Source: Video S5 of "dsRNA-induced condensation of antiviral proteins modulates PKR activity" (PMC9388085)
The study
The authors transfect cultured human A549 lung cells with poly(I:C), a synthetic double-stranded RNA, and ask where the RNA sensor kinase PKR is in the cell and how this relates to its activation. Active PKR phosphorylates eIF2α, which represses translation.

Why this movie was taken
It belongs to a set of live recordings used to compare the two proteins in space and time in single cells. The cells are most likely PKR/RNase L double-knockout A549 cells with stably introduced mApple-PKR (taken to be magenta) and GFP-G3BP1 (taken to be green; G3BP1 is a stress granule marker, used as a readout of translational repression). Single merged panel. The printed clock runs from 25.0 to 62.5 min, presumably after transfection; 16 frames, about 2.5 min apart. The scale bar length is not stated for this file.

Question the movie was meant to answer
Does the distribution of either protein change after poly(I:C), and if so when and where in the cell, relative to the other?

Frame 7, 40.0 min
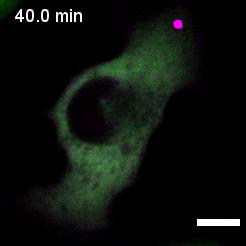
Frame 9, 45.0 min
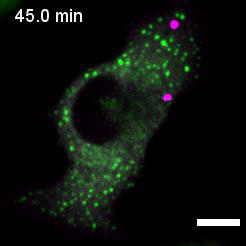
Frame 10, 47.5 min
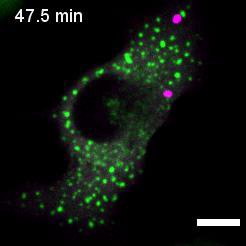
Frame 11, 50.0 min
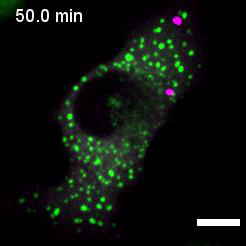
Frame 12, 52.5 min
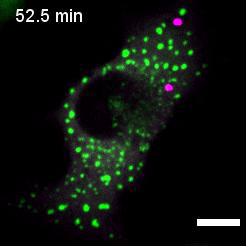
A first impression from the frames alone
Granule onset is not ordered simply by distance from the first PKR focus: the far end of the opposite arm granulates before nearer perinuclear cytoplasm. Seen: at 42.5 min distinct G3BP1 granules are almost confined to the arm with the first PKR focus. At 45 min distinct granules reach the thin far tip of the opposite arm, while the thicker cytoplasm just past the nucleus, closer to both PKR foci, is still mostly hazy with fine specks. It becomes clearly granular only at 47.5 min. Inference: a simple diffusing front from the focus should reach the perinuclear zone first. A cell-wide rise in phosphorylated eIF2α read out by local thresholds (thin periphery low, thick ER-rich perinuclear cytoplasm high) could give both the early focus arm and the early far tip. Out-of-focus haze from thick cytoplasm hiding small granules is the main alternative.

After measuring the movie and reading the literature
Far cell tip granulates before zone beside nucleus
After stress granules start near the first PKR focus they appear across most of the cell within about one frame, and the zone beside the nucleus looks late because its granules are weaker and build up more slowly (4 of 5 cells), not clearly because they start later.

What cannot be tested here comes first: there are no z stacks, no thickness or ER marker, no p-eIF2a reporter and no unclipped raw data, so no cause can be shown.

PKR foci usually precede stress granules, which mark translational shutdown. The reader noticed that after granules began in the arm with the first focus, the far tip of the opposite arm looked granular before cytoplasm beside the nucleus, and suggested a cell-wide rise in phosphorylated eIF2a read by local thresholds.

The picture is as described, but contrast misleads. At 45 min the band below the nucleus has as much new granule signal as the tip (+106 against +96) on a background almost four times brighter. Real tip granules pasted there before onset were missed 28% and 64% of the time in two frames. Only the bridge right of the nucleus is still at baseline. Nor is the tip early: nearer cytoplasm in its own arm is level or ahead, and there is no reversed gradient with distance (rho 0.20, p 0.35).

Scaling zones to their own late level leaves a smaller effect. The band reaches 20% at about 46.8 min and the bridge at 47.8, against 45.3 for the tip, no more than one frame interval. In the four other cells, measured the same way, the central zone was slower than a far side in three (sm03, sm04, sm06) and ahead in sm07, the fastest sampled. So 4 of 5 cells show slower central build-up. Yet in none of those four did the central zone become detectable in a later frame, so a later start is not shown. Clipping of bright granules could also make outer zones look faster.

The threshold idea does badly. The far tip, dimmer before stress than the focus arm, did not start with it, and brightness did not predict granulation. The focus side was detectable first in 4 of 5 cells; sm06 showed no lead, and by 20% time the near side was not ahead in sm03.

The source paper reports granules forming near edge foci and then spreading, concomitant formation with central foci, diffusion of phosphorylated eIF2a as one explanation and separate RNA entry sites as another. Fig. 5C plots distances in one cell; Fig. 4 adds no spatial onset. The SI was unavailable. Arsenite work found no early location preference, and ER work makes an organelle influence plausible without showing it.

I conclude that this is the known focus-side start, followed within about one frame by most of the cell, with a perinuclear zone where granule signal is weak and builds up slowly. That real slowing is new at most as a detail, at about 30%.

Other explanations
1. Visibility only, no biological difference (haze, thickness, clipping), about 25%. For: equal absolute signal below nucleus and at tip at 45 min; real tip granules pasted into the pre-onset below-nucleus band were missed 28% (frame 7) and 64% (frame 8) of the time. Against: the dim bridge (mean 40-47) is still at baseline at 45 min; slower rise after scaling in 4 of 5.
2. Focal plane: granules above or below the displayed plane, about 10%. Not testable; no z data.
3. Cell-wide even rise in p-eIF2a with local thresholds (reader's), about 5%. Against: the far tip is dimmer before stress than the focus arm (29 against 39), probably thinner, yet does not start with it (+5 against +143); near side first in 4 of 5. For: sm06 starts everywhere together; slower centre in 4 of 5.
4. Hidden second focus or poly(I:C) entry site near the tip, about 5%. For: authors cannot exclude separate entry sites or foci below detection. Against: none seen; tip does not lead its neighbours.

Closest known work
PMC9388085 (source; opened): nearest. Same cells; reports granules starting near an edge focus and spreading, or concomitant with central foci. Left as new: only the weaker, slower central build-up.
PMC4482703 (opened, passages): arsenite-treated HeLa; granules start without location preference, later gather near the nucleus. Differs: no point source, no slow central zone.
PMC10088059 (opened, passages): ER contacts affect P-body biogenesis and stress granule division; no map of granule onset.
PMC9086502 (opened, passages): PKR clusters do not enrich eIF2a; p-eIF2a at their edge; no granule order.
PMC11234502 (opened, passages): review of dRIFs; no onset order in passages read.
PMC3216988 (not opened, abstract only): small granules throughout, then merging near the nucleus.
No search hit reported the reversed order.

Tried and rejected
My first draft said a true central lag was not cleanly measured and leaned on low contrast; scaling four other cells to their own late level showed a slower rise in 3 of them, so it was revised.
Spearman over 44 tiles: at 42.5 min signal falls with path length (rho -0.44, p 0.003) but its fraction-of-final version does not reach significance (-0.21, p 0.18); at 45 min neither distance (-0.19, p 0.21) nor pre-stress brightness (-0.03, p 0.83) orders it; opposite half only (n 24) distance +0.20, p 0.35, brightness -0.13, p 0.54: no reversed gradient and no brightness threshold.
Relative contrast exaggerates the tip and was replaced. Interpolated 5% times overlap (tip 43.3 [43.1-43.5], below-nucleus 44.0 [43.3-45.2]). sm06 near-focus fractions are noisy (0.97, 0.41, 2.03).
Missing: clipping-free raw data, z stacks, thickness, ER and p-eIF2a markers.

